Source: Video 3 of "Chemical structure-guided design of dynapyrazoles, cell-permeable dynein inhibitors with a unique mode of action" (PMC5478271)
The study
The authors redesigned ciliobrevins, known cell-permeable inhibitors of cytoplasmic dyneins, into more rigid compounds, and tested these on purified human dynein and on transport inside living cells.

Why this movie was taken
It is part of the test of one new compound (compound 8) on intraflagellar transport, the two-way movement of particles along the primary cilium. Cells are living mouse kidney IMCD3 cells stably expressing mNeonGreen-IFT88, which labels the transport particles (shown here in grey on black). They were kept in low serum for 24 h to form cilia, then given 5 µM compound 8; solvent-control movies (0.3% DMSO) were filmed separately. Single panel, spinning disk confocal, 100x objective, 2 frames per second, printed clock (min:sec) from 00:00 to 01:00. Scale bar 3 µm. The authors took the wider end of a cilium as its base. The exact delay between adding the compound and this recording is not stated; the related measurements were made at 5 or 10 min.

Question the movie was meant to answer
How do IFT88 particles move along the cilium, in each direction, in the presence of the compound?

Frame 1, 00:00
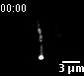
A primary cilium on a kidney epithelial cell carries its transport machinery along a microtubule axoneme, with IFT88 marking the trains because it is a core subunit of the IFT-B complex. From other work, trains assemble around the basal body, kinesin-2 hauls them to the tip, and dynein-2, which rides out as inactive cargo, is switched on after the trains are remodelled there and brings them back. This traffic supplies tubulin and moves signalling proteins. Compound 8 should test the return leg most directly, but outward traffic could also suffer if returning components are not recycled, or if the drug has other targets.

In this cell, already in compound 8, the cilium still holds IFT88 along roughly 6 µm. The largest pool sits in the compact, wide end, taken as the base, probably trains assembling or queued for entry. Along the shaft IFT88 is uneven: a faint stretch near the base, a gap, then brighter clusters about 3 and 4.5 µm out, likely single trains or several close together. The distal end is dim, so IFT88 has not piled up at the tip, as it often does when dynein-2 is lost genetically. One still cannot show whether these clusters are moving, or which way.

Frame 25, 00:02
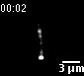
Kinesin-2 is probably already feeding IFT88 outward into the distal cluster in compound 8, so transport has not frozen. In IMCD3 cilia, IFT proteins average about 0.45 µm/s in both directions (PMC4171540), so a train travelling steadily for two seconds should shift by about a micrometre. The train first at 3.45 µm from the base steps to 3.6 and then about 4.05 µm and blends into the cluster, which ends rounder and brighter. A second spot then advances from about 2.8 to 3.55 µm in roughly a second and stops just short of it. The cluster itself stays within about 0.2 µm of 4.4 µm, so trains seem to gather there; whether any also leave cannot be told yet.

Closer in, signal spreads into the IFT88-poor gap and settles as a faint spot near 2.4 µm, suggesting some inward movement from about 2.8 µm. These assignments are tentative because trains overlap and blur together. The basal pool remains strong and the tip dim, so trains are not visibly accumulating at the tip.

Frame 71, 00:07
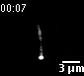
IFT88 moves back toward the base during these five seconds, so the return leg is not fully blocked in compound 8, though it looks slow. The faint mid-shaft train shifts inward in successive steps, from about 2.4 to 1.75 µm from the base, averaging 0.16 µm/s, well below the 0.45 µm/s reported for untreated IMCD3 cilia. Partly inhibited dynein-2, or intermittent pausing, would fit, but one train cannot establish the cause.

At about 00:06 IFT88 brightens just outside the basal pool, at 0.7 µm, and a second later the signal there has advanced to about 1.25 µm. Kinesin-2 has probably launched a train, which now meets the returning one in a patch at about 1.2 to 1.7 µm.

The distal cluster first stays compact, then dims and stretches. Its signal reaches toward the tip while its proximal neighbour drifts inward from about 3.6 to 3.2 µm. Trains are probably separating in both directions, so a permanent stall there now looks unlikely. Lost focus could contribute to the dimming. The tip still holds little IFT88.

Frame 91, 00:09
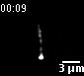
Traffic crosses in both directions within these two seconds in compound 8. The train launched from the base probably continues outward on kinesin-2: signal advances from about 1.25 to 1.6 µm, stretches past 2 µm, and leaves an IFT88-poor gap behind while the train near 2.7 µm brightens, as if the two had met there. That would take roughly 0.6 to 0.7 µm/s. The first returning train stays near 1.3 µm.

The return leg remains slower. The train next to the distal cluster continues inward from about 3.2 to 2.7 µm from the base, averaging 0.25 µm/s. Such slowing would fit dynein-2 motors that pull weakly or intermittently, though brief pauses also occur in untreated cilia. The distal cluster meanwhile resolves into two, near 4.3 and 3.6 µm. The inner one has probably separated and begun its own return, so the cluster held several trains rather than a permanent block.

Near the base, a separate faint spot at about 0.65 µm gives way to a tapered extension of the basal pool, either a train arriving or one being loaded. A small IFT88 spot becomes distinct at the far end, near 5.2 µm, then fades, so nothing is building up there.

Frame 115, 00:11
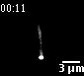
Compound 8 still lets IFT88 drift back toward the base slowly and unevenly, while an outward train probably crosses the returning ones. The patch nearest the base shifts from about 1.3 to 1.0 µm, then becomes a column continuous with the basal pool. This is probably the first returning train nearing the end of its trip, although material loaded outward could have helped close the gap.

The second returning train pauses near 2.75 µm, then dims and stretches inward, leaving faint spots near 2.4 and 1.8 µm. As it dims, the inner distal train brightens near 3.45 µm, then blurs outward until the brightest signal lies near 4.1 µm. The outward train from the base has probably moved on through both, covering the stretch from 2.75 to 4.1 µm at roughly 0.7 µm/s, although lateral overlap hides which material is which. The inner distal train itself has crept in only from about 3.6 to 3.45 µm, so its return continues slowly at best.

Stop-and-go movement would fit weakened dynein-2, but also ordinary pausing. IFT88 still does not build up at the tip.

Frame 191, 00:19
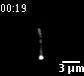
Three sets of IFT88 trains move toward the base in compound 8, so the return leg is slow but still delivers. The train nearest the base shifts from about 1.0 to 0.65 µm, then merges with the basal pool, leaving a gap behind it. The middle spot drifts from 2.4 to about 1.45 µm and ends as part of a faint stretch near the base, where IFT88 just outside the basal pool may be loading for an outward trip. The inner distal train moves from 3.4 to 2.75 µm over roughly four seconds, then slows almost to a halt.

All three average 0.1 to 0.2 µm/s, which makes weakened dynein-2 more plausible but does not prove it. No outward train can be followed with confidence here; faint signal stepping outward from the base around 00:15 to 00:18 may be one, hidden among the returning trains. The distal pool persists near 4.4 µm, probably as waiting or exchanging trains. The faint signal beyond it disappears, more likely reflecting IFT88 loss or lost focus than axoneme shortening.

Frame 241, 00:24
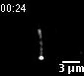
Kinesin-2 carries an IFT88 train along more than half of the shaft in compound 8, the clearest outward run so far. It starts beside the basal pool near 0.85 µm, passes about 1.3, 2.0 and 2.45 µm, and reaches 3.5 µm by about 00:23, averaging close to 0.6 µm/s. The mid-shaft spot flares as the train goes through and then dims, so the flare is probably a crossing rather than a change in the resident train.

That resident, the slow returning train, creeps only from about 2.7 to 2.45 µm in five seconds, so its earlier steady drift does not continue. It may be paused with dynein-2 failing to sustain movement. The first returning material nearer the base, near 1.1 µm, also barely advances.

At about 00:22 another bright train appears at 0.85 µm and moves to 1.4 µm by the end, a second departure from the base.

The distal pool condenses and brightens near 4.4 µm, after a faint spot had moved from about 3.35 to 4.15 µm into it, so arriving trains probably feed it, though focus could contribute. Faint IFT88 reappears briefly near 5.6 µm, supporting the view that the axoneme did not shorten.

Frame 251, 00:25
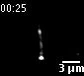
IFT88 trains move outward at two places along the shaft over about a second in compound 8, so kinesin-2 traffic continues alongside the hesitant return. The train that left the base a moment ago advances from about 1.4 to 1.7 µm in the first half second. It then fuses with the slow mid-shaft train, which has held near 2.4 µm, into one patch spanning about 1.6 to 2.7 µm. Since its departure it has averaged roughly 0.4 to 0.5 µm/s, so an outward train meeting a slow returning one explains the patch well. A dimmer spot left near 0.8 µm barely moves and is probably returning material close to the end of its trip.

Farther out, the earlier outward train completes its approach. The tail reaching inward from the distal pool, near 3.4 to 3.6 µm, fades as IFT88 concentrates first at 4.15 and then 4.4 µm, and the pool brightens. Trains may be gathering there to wait for remodelling or dynein-2 activation, though focus could add to the brightening. Beyond it only a trace remains, so trains still do not pile up at the tip.

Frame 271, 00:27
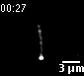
The distal IFT88 pool breaks up within about a second and a half, so the trains gathered there are not permanently jammed in compound 8. The pool first leans outward from about 4.4 to 4.6 µm from the base, then dims and stretches as a separate spot forms near 5.3 µm. A train has probably been carried on toward the tip by kinesin-2, at roughly 0.7 µm/s, leaving a smaller remainder at 4.45 µm. This closely follows the arrival of the latest outward train, which may have passed through the pool. The basal pool stays strong, but tilt of the distal part out of focus could still add to the dimming.

IFT88 also fills in on the proximal side, ending as a patch near 3.4 µm. Trains leaving on dynein-2 would explain this, but so would the next outward train emerging beyond the mid-shaft one, which dims as the patch appears. The mid-shaft spot otherwise holds at 2.3 to 2.5 µm, suggesting that the slow train paused there remains in place. The spot near 0.7 µm blends into the basal pool, probably a return docking.

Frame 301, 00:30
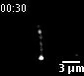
IFT88 is probably delivered outward to the distal pool over these three seconds, so kinesin-2 still carries trains along the shaft in compound 8. The patch near 3.4 µm from the base condenses into a bright train at about 3.55 µm. It then stretches into a bridge toward the distal pool, and the two become one brighter body near 4.3 µm. That step takes about a second, roughly 0.7 µm/s, faster than the returns seen here, though the merger hides its path and the pool itself shifts slightly inward. The outward reading of this patch now looks better than departure on dynein-2, and a faint remainder stays near 3.45 µm.

The train released earlier from the distal pool moves on from about 5.3 to 5.55 µm, and faint IFT88 then reaches almost 6 µm, so some material probably arrives at the tip. Little stays: only a weak spot near 5.3 µm is left. The pool that refills therefore lies well short of the tip.

The mid-shaft train holds near 2.3 µm, still apparently paused, while a small spot becomes distinct near 1.4 to 1.5 µm and may have begun to edge inward.

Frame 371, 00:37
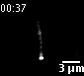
IFT88 leaves the distal pool toward the tip while a train near the base returns slowly, so both directions still run in compound 8. The pool near 4.4 µm from the base dims over the first two to three seconds as signal stretches outward from it, advancing from about 5.25 to 5.55 and then almost 6 µm by 00:34. One or more trains have probably been carried to the tip by kinesin-2, at roughly 0.4 µm/s. The tip then keeps a weak spot that dims slightly, so IFT88 lingers there without building up.

Nearer the base, the train at 1.4 µm steps inward to about 0.9 µm by 00:34, roughly 0.1 µm/s, and then on toward the basal pool. Weakened dynein-2 would fit. The brightening beside the pool at the end is more than this faint train could bring, so IFT88 is probably also loading for an outward trip.

The mid-shaft train holds near 2.3 µm for about three seconds, then drifts in again to about 1.8 µm, at a similar slow pace, while a faint spot shows near 2.5 µm. The remaining pool drifts in by only about 0.2 µm.

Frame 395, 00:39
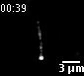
Kinesin-2 launches another IFT88 train from the base in compound 8, among the clearest outward departures so far. The bright train beside the basal pool edges from about 0.65 to 0.9 µm in the first second or so, stretches outward into a column, and is replaced by a brighter spot near 1.7 µm, leaving little signal behind. That gives roughly 0.4 to 0.5 µm/s, faster than the returns here, though the train seems to meet the faint, slowly returning one near 1.8 µm, so its exact end point is uncertain.

Farther out, the distal pool holds at 4.2 µm and then slips inward to about 4.0, while the spot beyond it drifts from 5.35 to about 5.1 µm, perhaps a slow dynein-2 return. A small spot persists at the tip, near 6 µm, so some IFT88 lingers there without building into a large pool.

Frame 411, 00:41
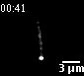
In compound 8, kinesin-2 probably carries IFT88 from the train that had just left the base farther along the shaft. The bright spot about 1.7 µm from the base stretches into a column spanning roughly 1.1 to 2.6 µm, then resolves into two dimmer spots near 1.6 and 2.5 µm. The weak spot already near 2.5 µm gains signal as the inner one loses it. Transfer between them would need about 0.5 µm/s, matching the departure speed, with the slower train it met perhaps left behind. The small spot at 1.2 µm could instead have supplied the inner one, so identities stay uncertain.

The distal pool meanwhile slips inward from about 3.9 to 3.7 µm, roughly 0.15 µm/s, extending its slow drift and consistent with weakened dynein-2. The spot near 5.1 µm stays put, so the return I suggested for it does not continue. IFT88 at the tip persists without growing.

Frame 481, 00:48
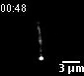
Two outward IFT88 trains pass a slowly returning pool in compound 8, which separates the two motors clearly. The distal pool creeps toward the base only from about 3.65 to 3.3 µm in four seconds, under 0.1 µm/s, as weakened dynein-2 would produce, and then blurs into a column.

The train that left the base at about 00:38 runs on through it. Its signal at 2.6 µm fades as the pool brightens, and a spot then emerges beyond the pool at 4.1 µm by about 00:44, a step that takes roughly 0.5 µm/s. The spot advances to 4.75 and then 5.0 µm, slowing at the end, while the small tip spot does not grow.

At about 00:45 another train shows near 1.2 µm from the base and climbs through 1.65 and 2.45 to 2.95 µm by the end, close to 0.6 µm/s. The bright body now near 2.9 µm is therefore mostly kinesin-2 cargo heading out, although it is running into the remains of the inbound pool. A fainter spot left behind near 1.3 µm, having edged in from about 1.6 µm over several seconds, is probably the slow train still pausing on its way home.

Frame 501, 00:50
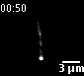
The outward IFT88 train pulls clear of the slow inbound one in compound 8, so kinesin-2 and dynein-2 cargo are seen passing on the same shaft. The bright body near 2.95 µm from the base stretches into a column of about 2.2 to 3.6 µm, then resolves into two. The outer spot passes 3.4, 3.5 and 3.65 µm and reaches 4.1 µm after two seconds, about 0.6 µm/s, the same pace at which this train climbed from the base, so it is very probably the same one. The inner piece only creeps from 2.6 to 2.5 µm and is much dimmer. It is best read as what remains of the inbound pool, moving or waiting on weakly pulling dynein-2, rather than as half of a train that split.

Beyond, IFT88 near 5 µm dims and its signal shifts inward toward 4.6 µm before the outward train arrives. Some of it may be starting to return and may add to the brightness at 4.1 µm. The spot near the base slips only from about 1.3 to 1.05 µm with little clear travel, and the small tip spot persists without growing.

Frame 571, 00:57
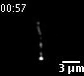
Kinesin-2 delivers an IFT88 train to the tip here, completing a run that can be followed along nearly the whole cilium in compound 8. The spot 4.1 µm from the base steps to about 4.5 and then 4.95 µm, stretches into a column, and the tip spot near 5.9 µm brightens severalfold about four to five seconds after the start. This last leg takes about 0.4 µm/s; counted from 1.2 µm at about 00:45, the run averages close to 0.5 µm/s. The tip then dims partly, so delivered IFT88 is probably being disassembled or leaving, but no return train can be followed out of the patch that remains from 4 to 5.3 µm.

The return leg stays hesitant. The mid-shaft train slips only from 2.55 to 2.3 µm, and the one near the base from about 1.05 to 0.8 µm, each well under 0.1 µm/s. That contrast with the outward run, on the same shaft, fits weakened dynein-2. Around 00:55 faint signal steps out from the base to about 1.8 µm just before the mid-shaft train brightens, probably another outward train joining it.

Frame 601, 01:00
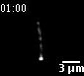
In compound 8, kinesin-2 probably carries IFT88 outward through the mid-shaft train, while what stays behind barely returns. The train holds near 2.3 µm from the base for about a second, dims as it stretches outward, then resolves into two. The outer spot appears near 3.15 µm and edges to 3.35 as it brightens. This fits the faint train that left the base about five seconds earlier: 1.3 to 3.35 µm gives roughly 0.4 µm/s, as in earlier outward runs. However, a faint spot was already near 3.4 µm, so material moving in from the distal patch could contribute. The inner spot slips only to 2.1 µm, with a faint tail toward the base that may be a slow dynein-2 fragment.

The train at 0.8 µm blends into the basal pool, probably docking, though loading could look alike. The distal patch and the tip spot persist without growing. Over the minute, outward trains keep leaving the base at roughly 0.4 to 0.6 µm/s, while returns mostly manage 0.1 to 0.2 µm/s or stall. In the two solvent-control cilia returns mostly run at about 0.2 to 0.5 µm/s, so weakened dynein-2 fits, though so few cilia cannot prove it.

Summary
IFT trains move IFT88 along the axoneme. From other work, kinesin-2 drives the outward leg, and dynein-2 rides out as cargo, then powers the return. In compound 8, this cilium keeps a strong basal IFT88 pool and uneven trains over about 6 µm. From 00:02 to 00:19, several trains creep inward at roughly 0.1 to 0.2 µm/s, and some merge with the basal pool; one then nearly stalls at mid-shaft, near 2.3 to 2.7 µm from the base. Outward trains leave the base repeatedly, at about 00:06, 00:19, 00:22, 00:37 and 00:45, with a faint one near 00:55, and pass through these slow trains at roughly 0.4 to 0.6 µm/s. A distal pool near 4.3 µm gathers arriving trains and releases material toward the tip (00:24 to 00:34). It drifts inward from about 00:38, reaching roughly 3.3 µm by 00:45. The train seen at 1.2 µm at 00:45 crosses what is left of this pool and reaches the tip at about 00:55. At 01:00, the tip still holds only a small spot.

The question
IFT88 trains still move both ways in compound 8, but unequally. Outward runs cross much of the cilium at about 0.4 to 0.6 µm/s (00:06 to 00:11, 00:19 to 00:25, 00:37 to 00:47, 00:45 to 00:55), close to the 0.45 µm/s reported for untreated IMCD3 cilia in both directions (PMC4171540). Returns are slow, mostly 0.1 to 0.2 µm/s, and interrupted by long pauses in which they hardly move. In the paper's two solvent-control movies, measured the same way, most of the clearer returns run at about 0.2 to 0.5 µm/s, while the clearest outward runs reach similar speeds to those here; the second compound 8 movie also shows slow returns. This fits dynein-2 being weakened more than kinesin-2. It remains two cilia per condition with different lengths and display scaling, trains merge where they cross, and faint fast trains could be missed, so neither the size of the effect nor any change in train number can be settled.

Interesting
First, IFT88 gathers about 1.5 µm short of the tip until around 00:37, whereas in both control cilia the distal pool sits at the end of the visible signal. Outward trains might wait or exchange there, perhaps at a change in the axoneme, or slow returns might bank up. I am fairly sure of the pool, unsure of its cause. Testing could combine an axoneme-tip marker, photobleaching of the pool and electron tomography, with solvent controls.

Second, fast outward trains pass slow inward ones on one shaft (00:19 to 00:25, 00:41 to 00:50), and the slow train is still there afterward. Separate tracks for the two directions, as described in other cilia, would allow this, although exchange of IFT88 during the crossing would look similar. My confidence in the crossings is moderate to high, in the explanation low. Photoactivating single trains, or imaging IFT88 with dynein-2 in two channels at higher speed, would test it.

Third, a small tip spot is present from about 00:34 onward and brightens when the train arrives around 00:55, then only partly dims. Turnaround there could be slowing slightly as dynein-2 weakens, but better focus could also explain the persistence. My confidence is low. Longer imaging with a membrane reference, a dose series and washout would test this.

